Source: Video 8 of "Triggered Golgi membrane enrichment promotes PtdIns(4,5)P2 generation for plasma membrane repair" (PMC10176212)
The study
The authors puncture the epidermis of living young adult C. elegans with a microinjection needle and film the large syncytial epidermal cell hyp7, asking how phosphatidylinositol lipids and the enzymes that make them behave after plasma membrane damage.

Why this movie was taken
It follows a lipid kinase and a lipid reporter together after needle wounding. The worms express, in the epidermis (col-19 promoter), GFP::PPK-1 (shown in green, judging by the fluorophore), the worm PI4P 5-kinase that converts PtdIns4P to PtdIns(4,5)P2, and mKate2::P4M (shown in red, judging by the fluorophore), a reporter that binds PtdIns4P. No drug or RNAi treatment is stated. There is one merged panel, a single confocal plane, one image every 60 s for about 60 min. The printed clock (h:min:s) runs from 00:05:00 to 01:04:00, probably time after wounding. The wound is not labelled in the frames. Scale bar 10 µm.

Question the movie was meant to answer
After a needle wound, do the distributions of GFP::PPK-1 and mKate2::P4M change, and if so where, when, and how do the two signals relate to each other?

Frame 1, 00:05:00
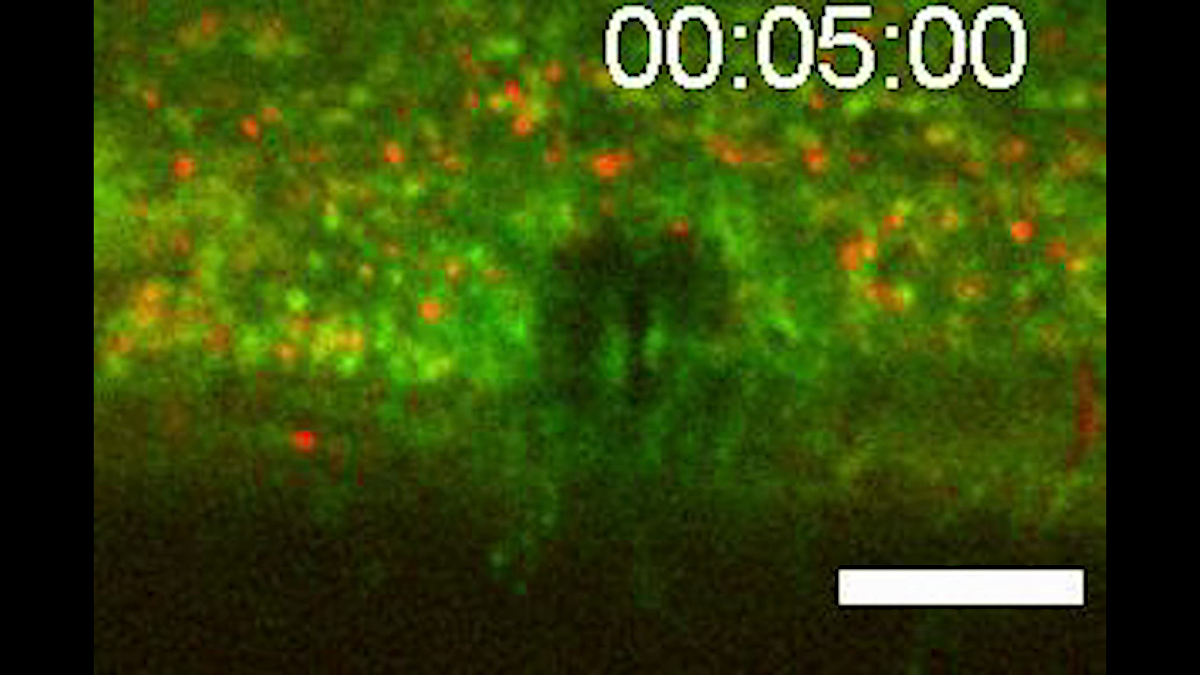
The epidermis here is hyp7, a thin syncytium under the cuticle whose continuous plasma membrane must be resealed after a puncture, with no cell borders to confine the damage. Phosphoinositides mark its membranes: in other cells PtdIns4P sits on Golgi, endosomes and plasma membrane, and PI4P 5-kinases such as PPK-1 convert it to PtdIns(4,5)P2, which helps anchor actin regulators and guide membrane traffic. The movie asks whether the kinase and its substrate lipid are redistributed during repair, though P4M reports PtdIns4P, and GFP::PPK-1 reports where the enzyme is, not its activity or product.

Five minutes in, probably counted from wounding, the cell has a gap roughly 8 µm across where both reporters are depleted, most likely the puncture site, with a few faint PPK-1 streaks inside. The gap borders a dim strip of epidermis, perhaps where hyp7 becomes extremely thin over body-wall muscle (known anatomy, PMC10010689). PPK-1 is spread through the surrounding cytoplasm in a grainy pattern and is somewhat richer on one flank of the gap, perhaps early recruitment or just thicker cytoplasm in this plane. P4M labels scattered puncta about a micrometre or less wide, probably Golgi or endosomal compartments, over a haze. Many PPK-1 grains coincide at least partly with P4M, so some of the kinase may start out on or beside PtdIns4P-bearing compartments. Neither forms a clear ring at the wound yet. Without a pre-wound frame, any earlier response cannot be judged.

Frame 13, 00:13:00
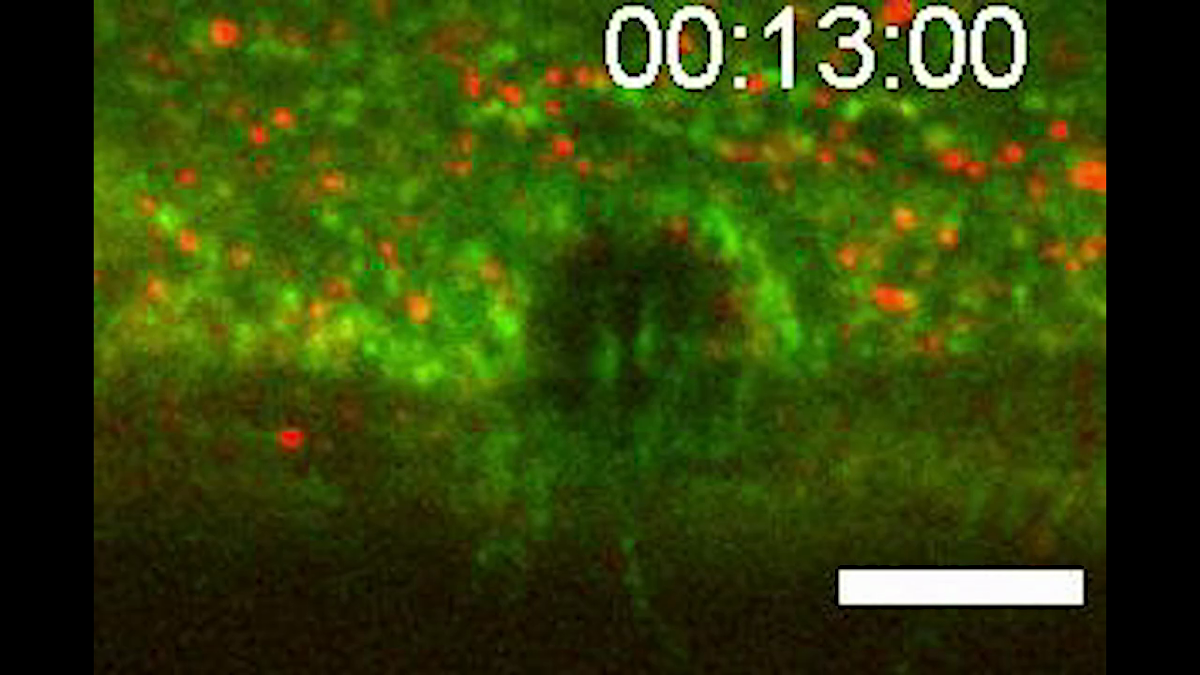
Hyp7 is now gathering PPK-1 beside the wound. The kinase, diffuse there at five minutes, sharpens from about 9 min into a curved band roughly 6 µm long on the flank opposite the earlier rich patch, and that patch also reaches brightly up to the gap. The band builds over minutes while PPK-1 farther away stays grainy, which favours local recruitment to membrane near the damage, although folded membrane or piled-up cytoplasm could look similar. PI4P 5-kinase there could supply PtdIns(4,5)P2 for actin assembly; after laser wounds in this epidermis an actin ring forms within about five minutes (PMC7043892), but neither is reported here.

P4M shows a fainter, diffuse rise on the same flank, centred about half a micrometre nearer the gap than the PPK-1 band and overlapping its inner half, so PtdIns4P-bearing membrane may be gathering there too. Away from the wound the two reporters separate: PPK-1 grains no longer coincide with P4M puncta as they did at five minutes, which could mean the kinase leaves those compartments or that the plane has shifted. Distant P4M puncta look brighter and more distinct, but puncta in an unwounded worm from the same study also brighten over ten minutes, so this need not be a wound response. The gap is still about 8 µm wide, so PPK-1 has concentrated before any visible closing.

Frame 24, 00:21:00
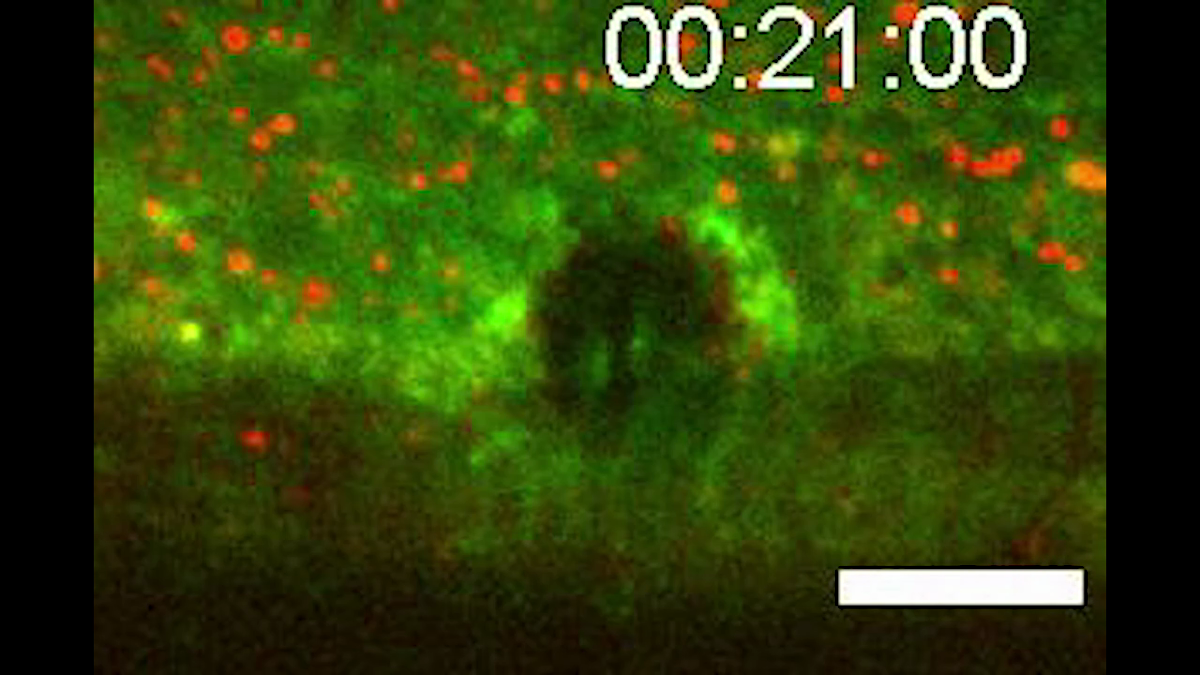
Hyp7 keeps loading PPK-1 onto the wound margin without yet pulling it closed. The kinase arc broadens from a thin line into a brighter band about 2 µm thick over these eight minutes, and on the opposite flank PPK-1, earlier spread along a wide strip, is now concentrated against the gap edge. Gradual gain on both sides, while more distant PPK-1 becomes smoother and less grainy, strengthens the case for local recruitment or retention, although cytoplasm massing at the edge remains possible. The enrichment is two flanks, not a closed ring, and the gap stays about 8 µm wide.

P4M rises with the kinase on both flanks, though less steeply: its diffuse signal there is now up to about twice that of nearby cytoplasm between puncta. On the arc flank P4M reaches nearly a micrometre farther toward the gap than PPK-1, so it shows as a rim inside the band while also overlapping it. PtdIns4P-bearing membrane therefore probably gathers at the wound along with the enzyme, rather than simply being used up. A P4M cluster several micrometres beyond the arc fades, while many other puncta persist; it could have lost PtdIns4P or simply left this single plane. In the dim strip beside the gap both reporters also rise slightly, while the rest of the strip does not. Conversion to PtdIns(4,5)P2 cannot be read from this.

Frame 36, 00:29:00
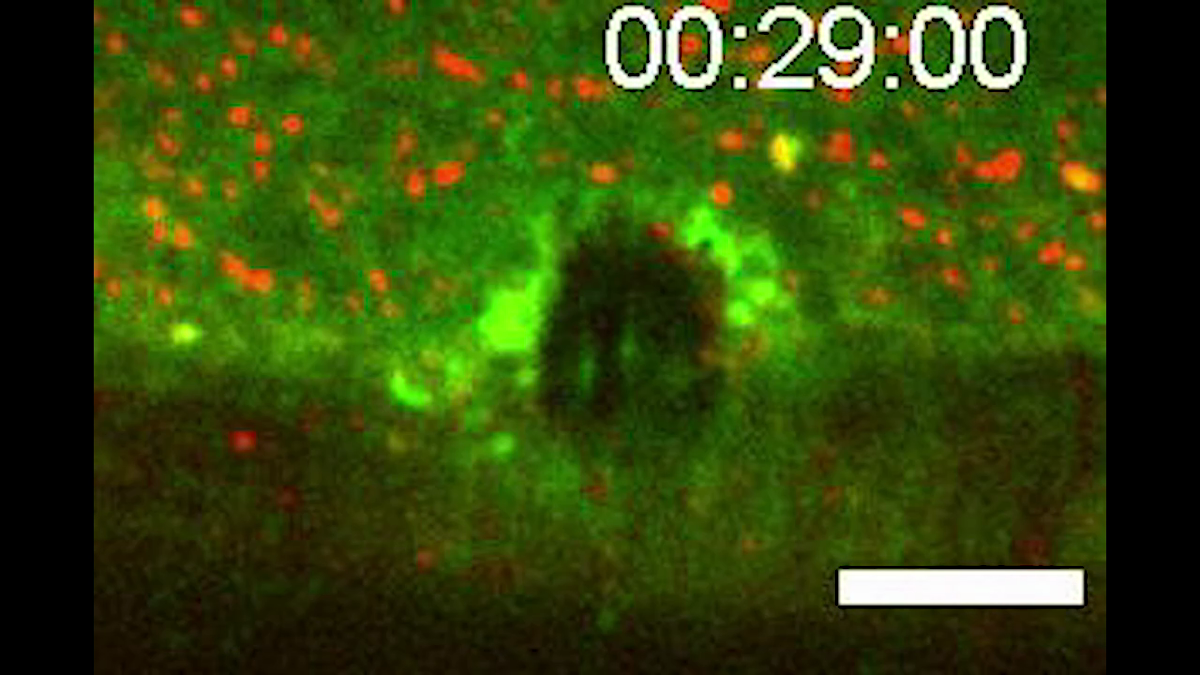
Hyp7 is now condensing PPK-1 at the wound into discrete, membrane-like clusters instead of simply adding to a diffuse margin. On the flank where the kinase was spread broadly, it gathers from about 25 min into a bright patch roughly 2 µm across against the gap, continuous with a thin line along the wall, while the haze around it thins. A small crescent, visible from about 22–23 min, sharpens some 5–6 µm from the edge. The opposite arc breaks into beads and lobes. Such curved, lobed shapes suggest PPK-1 on folded or vesiculating membrane, perhaps PtdIns(4,5)P2-rich, and make simple cytoplasmic crowding less likely as the whole explanation.

P4M stays raised across both flanks, including the bright patch, but it is smoother and does not sharpen into the brightest PPK-1 lobes of the arc. The apex between the flanks still lacks it. PtdIns4P and kinase thus share the wound margin without matching in detail. The crescent and one distant spot carry both reporters. In the dim strip next to the gap, diffuse P4M and PPK-1 hold their gain and a few P4M puncta appear, while the strip farther along gets dimmer, so cytoplasm or organelles may be moving into the thin epidermis there, or it may be swelling into the plane. The gap has narrowed slightly, to about 7–7.5 µm, but remains open.

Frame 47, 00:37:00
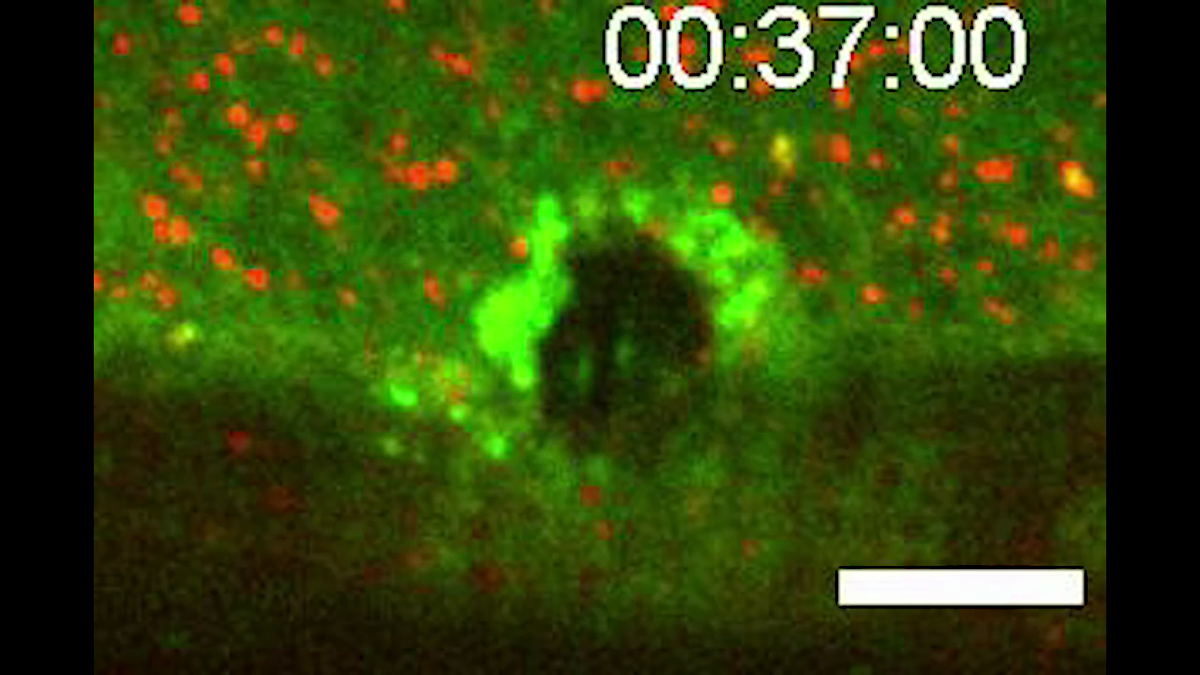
Hyp7 is now extending PPK-1 enrichment around the wound, joining the two flanks into a nearly continuous horseshoe. The broad-flank patch grows to about 3 µm wide, and its thin line along the wall thickens into a band nearly 8 µm long. From about 32 min, PPK-1 beads also bridge the margin between the flanks, while the opposite arc thickens and shows small hollow loops. This gradual filling fits continued recruitment onto folded or vesicular membrane at the edge. The side facing the dim strip stays without a bright band, perhaps because the epidermis is thinner or out of this plane there. The distant crescent shrinks to a compact spot.

P4M does not fade at its inner rim; instead PPK-1 spreads inward over it, so the two edges nearly coincide on the arc flank. P4M also begins to rise at the apex, where it was close to the surrounding level at 29 min. On the broad flank, by contrast, P4M drops by about a fifth while PPK-1 there stays intense. PtdIns4P consumption by the kinase could explain that local dip, as could movement of membrane out of plane. One P4M punctum sits just outside the band. The gap narrows modestly, to about 6.5–7 µm, as PPK-1-rich material bulges inward, so true closure is unproven.

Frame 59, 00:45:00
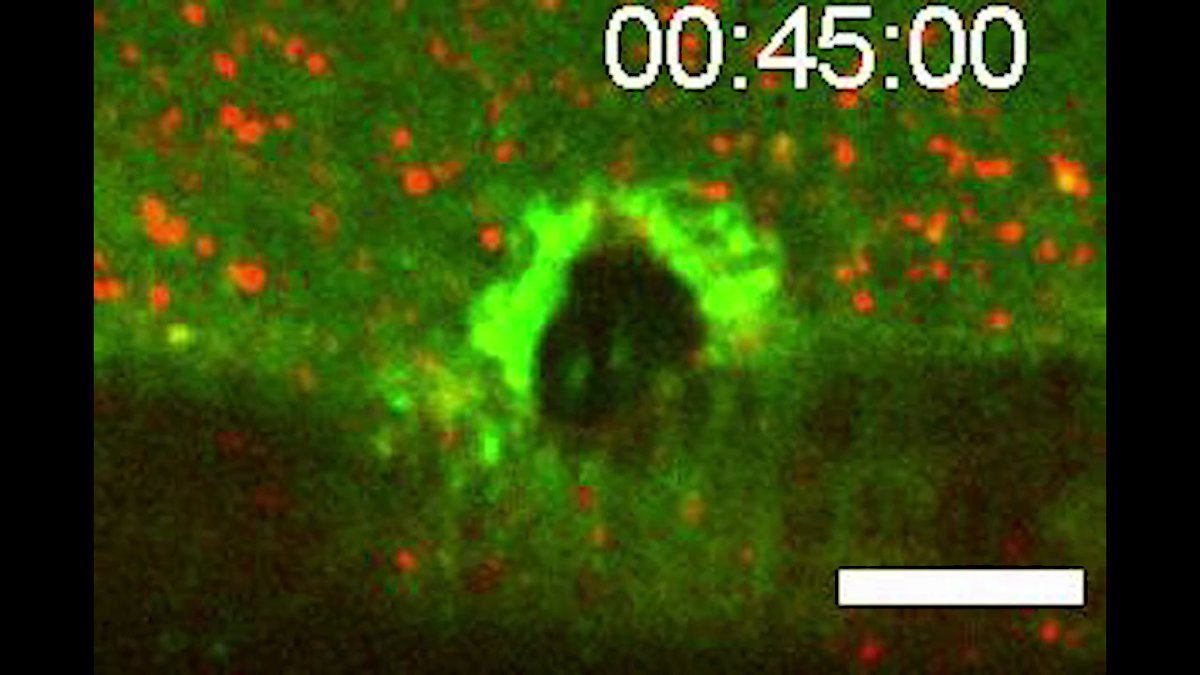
Hyp7 is now consolidating PPK-1 into an arch around the wound rather than recruiting it at new sites. The beads between the flanks fuse from about 41 min, and by 44-45 min a band lines the edge, still thin and dim at the apex. The later-recruiting flank resolves into an inner strip along the gap plus an outer mesh around dark holes about 1 µm wide. The hollow loops therefore persist and spread, which fits PPK-1 on the surfaces of folded membrane or vacuoles, perhaps made by endocytosis or membrane fusion during repair; in another wound from the same study a myristoylated membrane marker outlines similar loops. The compact spot beyond the other flank dims.

P4M now forms a fainter arch of its own along the same edge. It rises most at the apex, by about half in eight minutes, and on the meshed flank, so that by 45 min the margin carries roughly twice the P4M of nearby cytoplasm between puncta. The broad flank stays at its lowered level. PtdIns4P-bearing membrane is thus accumulating along with the kinase, which argues against simple depletion, though PPK-1 signal leaking into this channel may add a little. Most bright P4M puncta stay outside the arch.

The gap tapers toward the apex but stays about 6.5 µm at its widest, and the side facing the dim strip still lacks a bright PPK-1 band, so the edge is remodelling more than closing.

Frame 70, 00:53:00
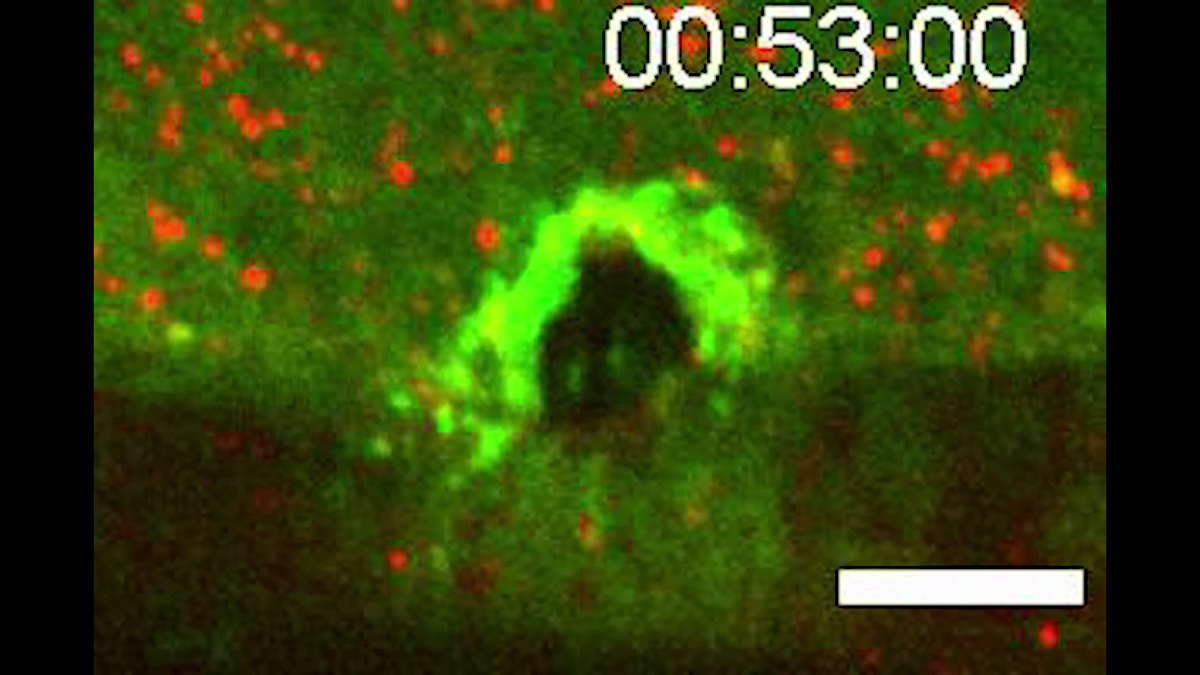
Hyp7 is now completing the PPK-1 arch at its apex and extending it down one flank. The bridge strengthens over 47-50 min into a band nearly 2 µm thick. The solid flank lengthens and loosens into strands around a dark hole, linking with the PPK-1 cluster below it, while the meshed flank fills in along its inner side. Folded or vacuolated membrane is therefore plausible on both flanks, with PPK-1 still accumulating almost an hour in.

A small PPK-1 body appears just outside the solid flank at about 47 min, beside a P4M punctum, and fades by 53 min. It may be a vesicle leaving the band or this plane.

The P4M arch strengthens at the same time, most at the apex, where it gains about a quarter and becomes the brightest part, while the wall above the solid flank and the lower cluster also rise. P4M therefore builds up in step with PPK-1 at the newest part of the arch, as expected if membrane bearing both is delivered or retained there. The bright, discrete puncta stay outside. In the dim strip beside the gap, a broad zone more than 15 µm long keeps about twice the PPK-1 of the strip on either side and holds several P4M puncta, so the wound also alters this thin region without building a sharp band. The gap narrows slightly, to about 6 µm.

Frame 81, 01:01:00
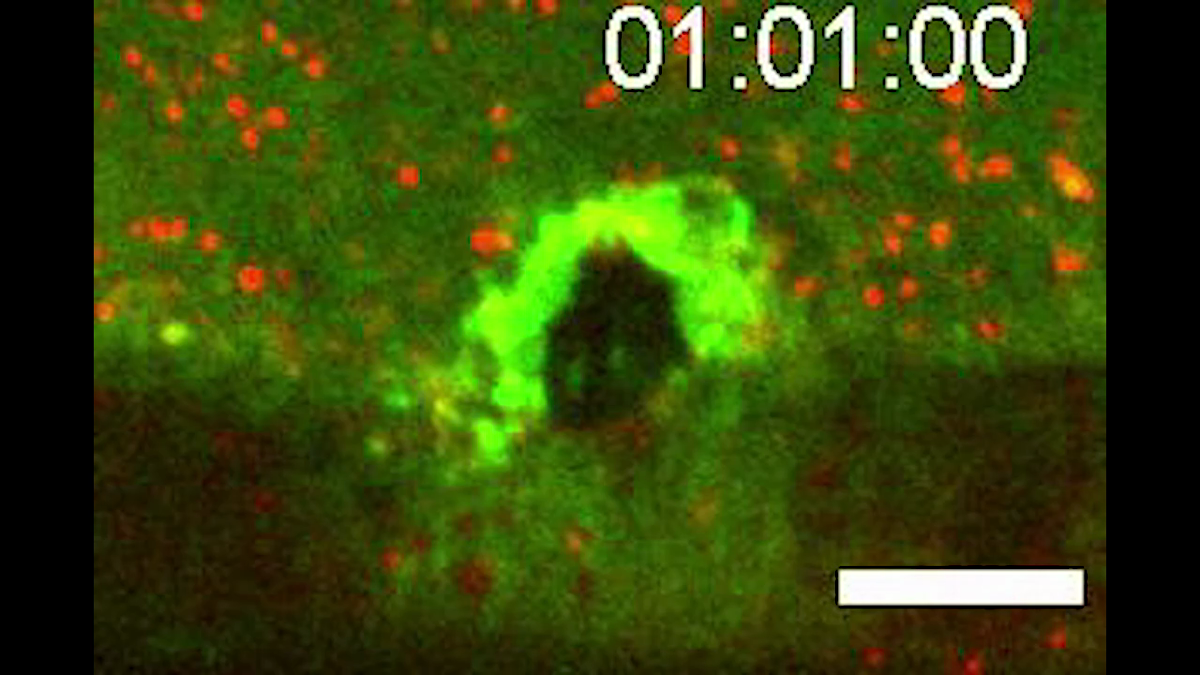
Hyp7 is still remodelling the PPK-1 arch an hour in, packing the enzyme more densely on both flanks while one shoulder opens into a hollow loop. The lower end of the meshed flank fills into a nearly solid patch about 3 µm across, but on its outer shoulder a small PPK-1 rim around a dark space, present from about 55 min, widens to about 2 µm by 61 min. This is the clearest sign yet of PPK-1 on the surface of a vacuole or deep membrane fold, though a single plane cannot separate these. The dark hole in the solid flank narrows as its strands thicken, without closing.

P4M keeps rising along the arch and most at the apex, where it is now well over twice the nearby cytoplasm between puncta; the flanks gain less or level off. That uneven pattern is hard to explain by PPK-1 signal leaking into the P4M channel, although the PPK-1 display is saturated on the arch and cannot rule out a small contribution. PtdIns4P is probably supplied or retained there while the kinase accumulates, which argues further against simple depletion. The P4M punctum outside the solid flank enlarges and elongates, perhaps by clustering, but stays separate.

The gap is now slightly under 6 µm wide, and its side facing the dim strip still lacks a PPK-1 band.

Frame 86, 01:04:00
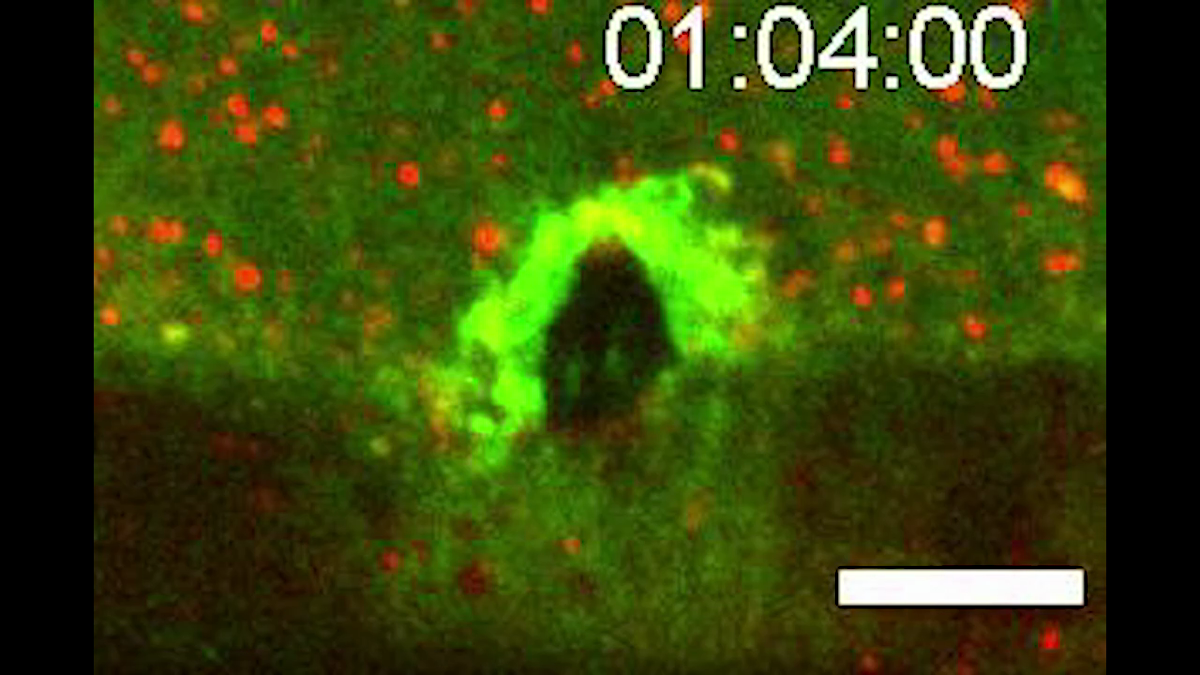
Hyp7 is still reworking the PPK-1-rich membrane at the wound. The hollow loop on the shoulder loses its outer wall within about a minute after 61 min, its remnant draws back toward the band, and by 64 min a short hook carrying both PPK-1 and P4M remains. A collapsing or fusing vacuole, an unfolding membrane or a shift out of plane could each explain this, so the loop was transient. The dark hole in the solid flank, narrowed a few minutes ago, stays open, and the P4M punctum beside the flank rounds up again, so its elongation did not last.

P4M now outlines the same arch as PPK-1, strongest at the apex and reaching into the lower cluster, while the bright puncta stay separate. A thin, weak P4M rim also lines the edge facing the dim strip, where PPK-1 forms no band. Over the hour the kinase accumulates strongly and P4M follows more weakly, so enzyme and substrate lipid share the wound margin. That could support local PtdIns(4,5)P2 synthesis, but neither product nor actin is shown. The gap, now roughly 5.3 µm wide, has narrowed by about a third since 5 min, and its open area in this plane has roughly halved since 17 min; membrane resealing cannot be judged.

